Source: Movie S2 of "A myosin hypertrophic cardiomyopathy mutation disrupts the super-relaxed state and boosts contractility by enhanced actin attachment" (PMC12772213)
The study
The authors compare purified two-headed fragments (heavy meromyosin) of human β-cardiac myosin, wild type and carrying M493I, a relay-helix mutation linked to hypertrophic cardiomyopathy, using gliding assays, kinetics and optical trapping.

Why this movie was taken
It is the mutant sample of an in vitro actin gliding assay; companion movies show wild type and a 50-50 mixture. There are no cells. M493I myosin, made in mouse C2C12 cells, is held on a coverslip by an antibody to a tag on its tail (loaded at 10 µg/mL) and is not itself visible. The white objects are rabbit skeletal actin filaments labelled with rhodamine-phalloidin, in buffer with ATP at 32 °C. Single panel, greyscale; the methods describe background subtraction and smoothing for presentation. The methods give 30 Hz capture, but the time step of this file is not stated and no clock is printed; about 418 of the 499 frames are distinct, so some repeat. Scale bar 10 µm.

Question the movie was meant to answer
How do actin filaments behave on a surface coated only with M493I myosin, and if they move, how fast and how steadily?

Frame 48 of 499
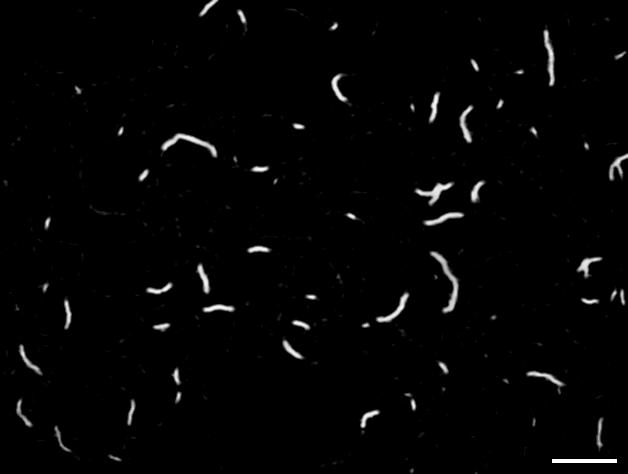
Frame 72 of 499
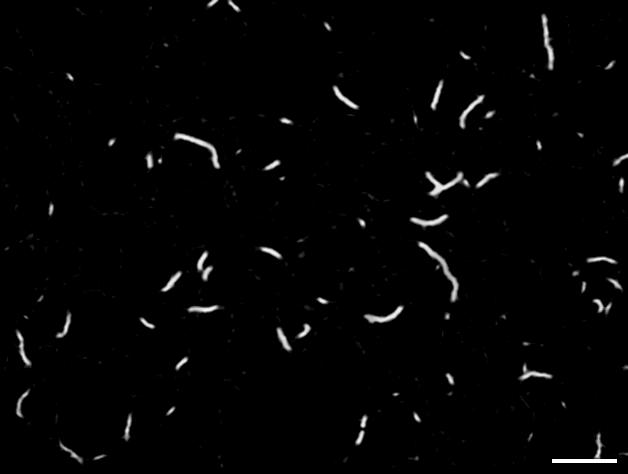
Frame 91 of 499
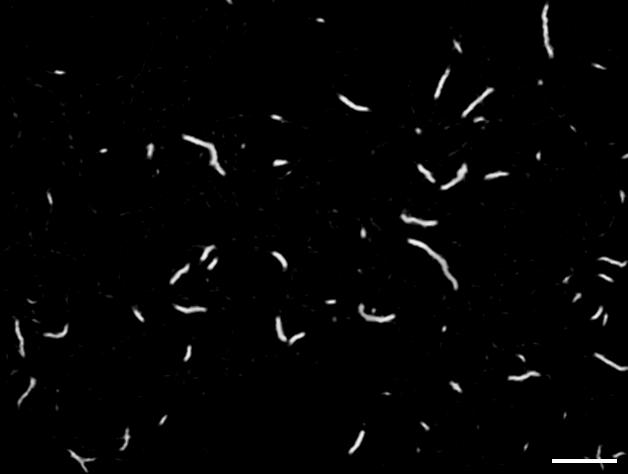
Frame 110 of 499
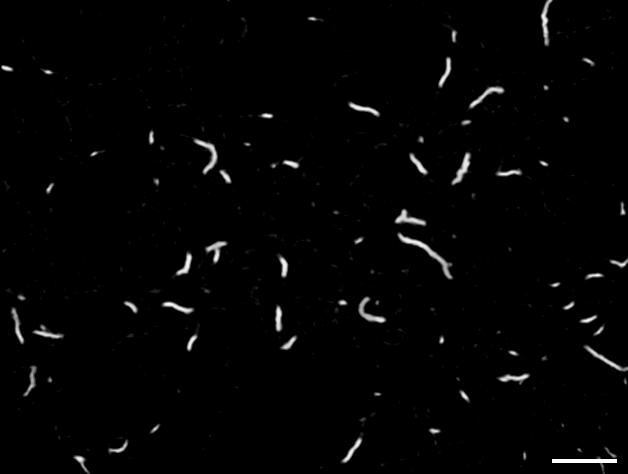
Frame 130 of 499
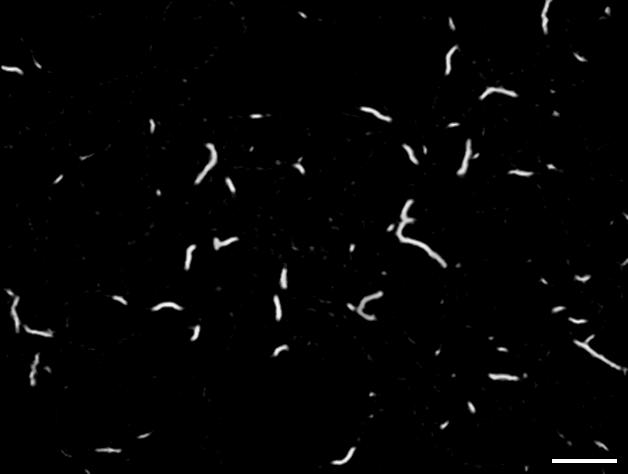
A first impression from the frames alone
M493I speed per frame is close to the 50-50 mixture and far below wild type. Measured in the summary: about 0.09 um per frame here, about 0.10 in the mixture and 0.31 in wild type. If the files share a time step, half mutant heads give almost full slowing. A linear average would give about 0.20, so the mixture is strongly mutant-weighted. Inference: heads attached longer act as a brake on faster heads, which would make a heterozygous mixture behave much like the mutant at low load. The movie cannot separate longer attachment from smaller stroke, and surface composition may differ from the mixing ratio.

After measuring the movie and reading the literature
Half mutant myosin slows actin almost fully
On a glass surface where half the heart-muscle myosin motors carry the slow M493I mutation, actin filaments glide only about 9% faster than on mutant motors alone and about three times slower than on normal motors, as the source paper already plots.

Untested by these movies are the cause of the slowing, the surface composition and the true time step; each condition is a single field. What is seen is a comparison of speeds.

People with this disease carry both normal and M493I β-cardiac myosin, so it matters which motor sets the speed when both pull on one actin filament. The first reader noticed that filaments on a half-and-half surface move almost as slowly as on mutant myosin alone.

That holds. Median speeds were 0.299 µm per frame on normal myosin (281 tracks), 0.0873 on M493I (251) and 0.0953 on the mixture (1045). In the mixture 1044 of 1045 tracks were slower than the midpoint of the two pure samples. It remained slightly faster than the mutant in 12 of 12 space-time blocks, by 9% overall, though by only 3% for the largest objects. The tracker recovered known speeds on synthetic filaments. Repeated frames, drift and filament size do not explain the result, although few static objects were available for a drift test.

Dividing by published speeds gives 0.187, 0.190 and 0.183 s per frame, consistent with one shared interval. This is a consistency check, not a clock.

The braking idea is supported by the paper's other experiments. Traps show unchanged stroke and fivefold longer attachment, which rules against a smaller stroke. A simple drag model weighted fivefold gives the plotted 0.52 µm/s at half mutant and fits most low fractions, but it predicts 0.85 where about 0.94 is plotted at 10%. The movie alone asks for a weight of 7 to 9, a Hill-type model for 16 to 21, and the duty-ratio weight of 12 fails against the plot. So the direction is secure and the size of the drag is not. Behaviour of heterozygous muscle was not tested.

None of this is new. Text, Table 1 and Fig 1D report the full titration, say that speed nears its low plateau at half mutant, and propose frictional loading. The nearest other paper, from the same group of authors, found that another slow mutant, S532P, mixes linearly with normal myosin, so slow mutants do not all dominate.

A by-product: the M493I panel of Fig 1C matches, by eye, the first 50 frames of this movie, about 9.5 s, while its colour bar reads 50 s. The bar probably counts frames. This does not change the conclusion.

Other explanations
1) Unequal time steps. For: no file interval is stated. Against: implied steps agree at 0.183-0.190 s, and published µm/s values show the same ratio. About 3%. 2) More mutant on the surface than mixed. For: never measured. Against: same tag and antibody, and Fig 1D already shows about a 41% fall at 10% mutant, so a moderate error would not matter at 50%. About 5% as main cause; it cannot be excluded as a contributor. 3) Smaller mutant stroke. Against: equal strokes in the trap. About 2%. 4) Other mutant changes that raise drag (more available heads, force-resistant detachment, both reported in a check-10 text) rather than attachment time alone. Not separable here; about 5% as the main cause, likely contributors. 5) Filament density or size. The mixture field has 2.6 times more objects. Against: size changes speed by at most about 20% within a movie, far less than the 3-fold gap. Under 1%.

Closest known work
PMC12772213 (source, opened): same comparison, full titration, same mechanism and model; nothing is left as new. PMC12597268 (opened), nearest other paper: same tag, antibody and mixed-motor model; WT with slow DCM mutant S532P mixes linearly (force ratio 1.0), cardiac/skeletal mixes are concave (3.3). Same assay, different mutant, different curve shape. It gives capture as 5 to 30 fps, compatible with the 5.3 fps inferred here, and cites Warshaw 1990 and Harris 1994 for mixed-motor drag (not opened). PMC5524339 (passages): long-attached Dictyostelium G680V mixed at 0.01% with skeletal HMM gives intermittent, faster sliding; different motor and effect. PMC7895523 R712L (passages) and PMC2040505 R403Q (passages): no mixed gliding found with my search words.

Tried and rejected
Repeated or dropped frames (none). Drift, movie time and filament size as causes. 30 Hz as the file step (WT would be 9 µm/s). One second per frame, which would fit the colour bar, rejected because WT would be 0.3 µm/s against 1.6 in Table 1 and 1.69 in PMC12597268. The linear average as the only null: with equal weights, a linear-drag model already gives 78% of the slowing and my Hill-type model 0.157-0.184 µm/frame, so how far the mixture departs from 'expected' depends on the model. A duty-ratio weight of 12 as the exact drag (fails against Fig 1D).

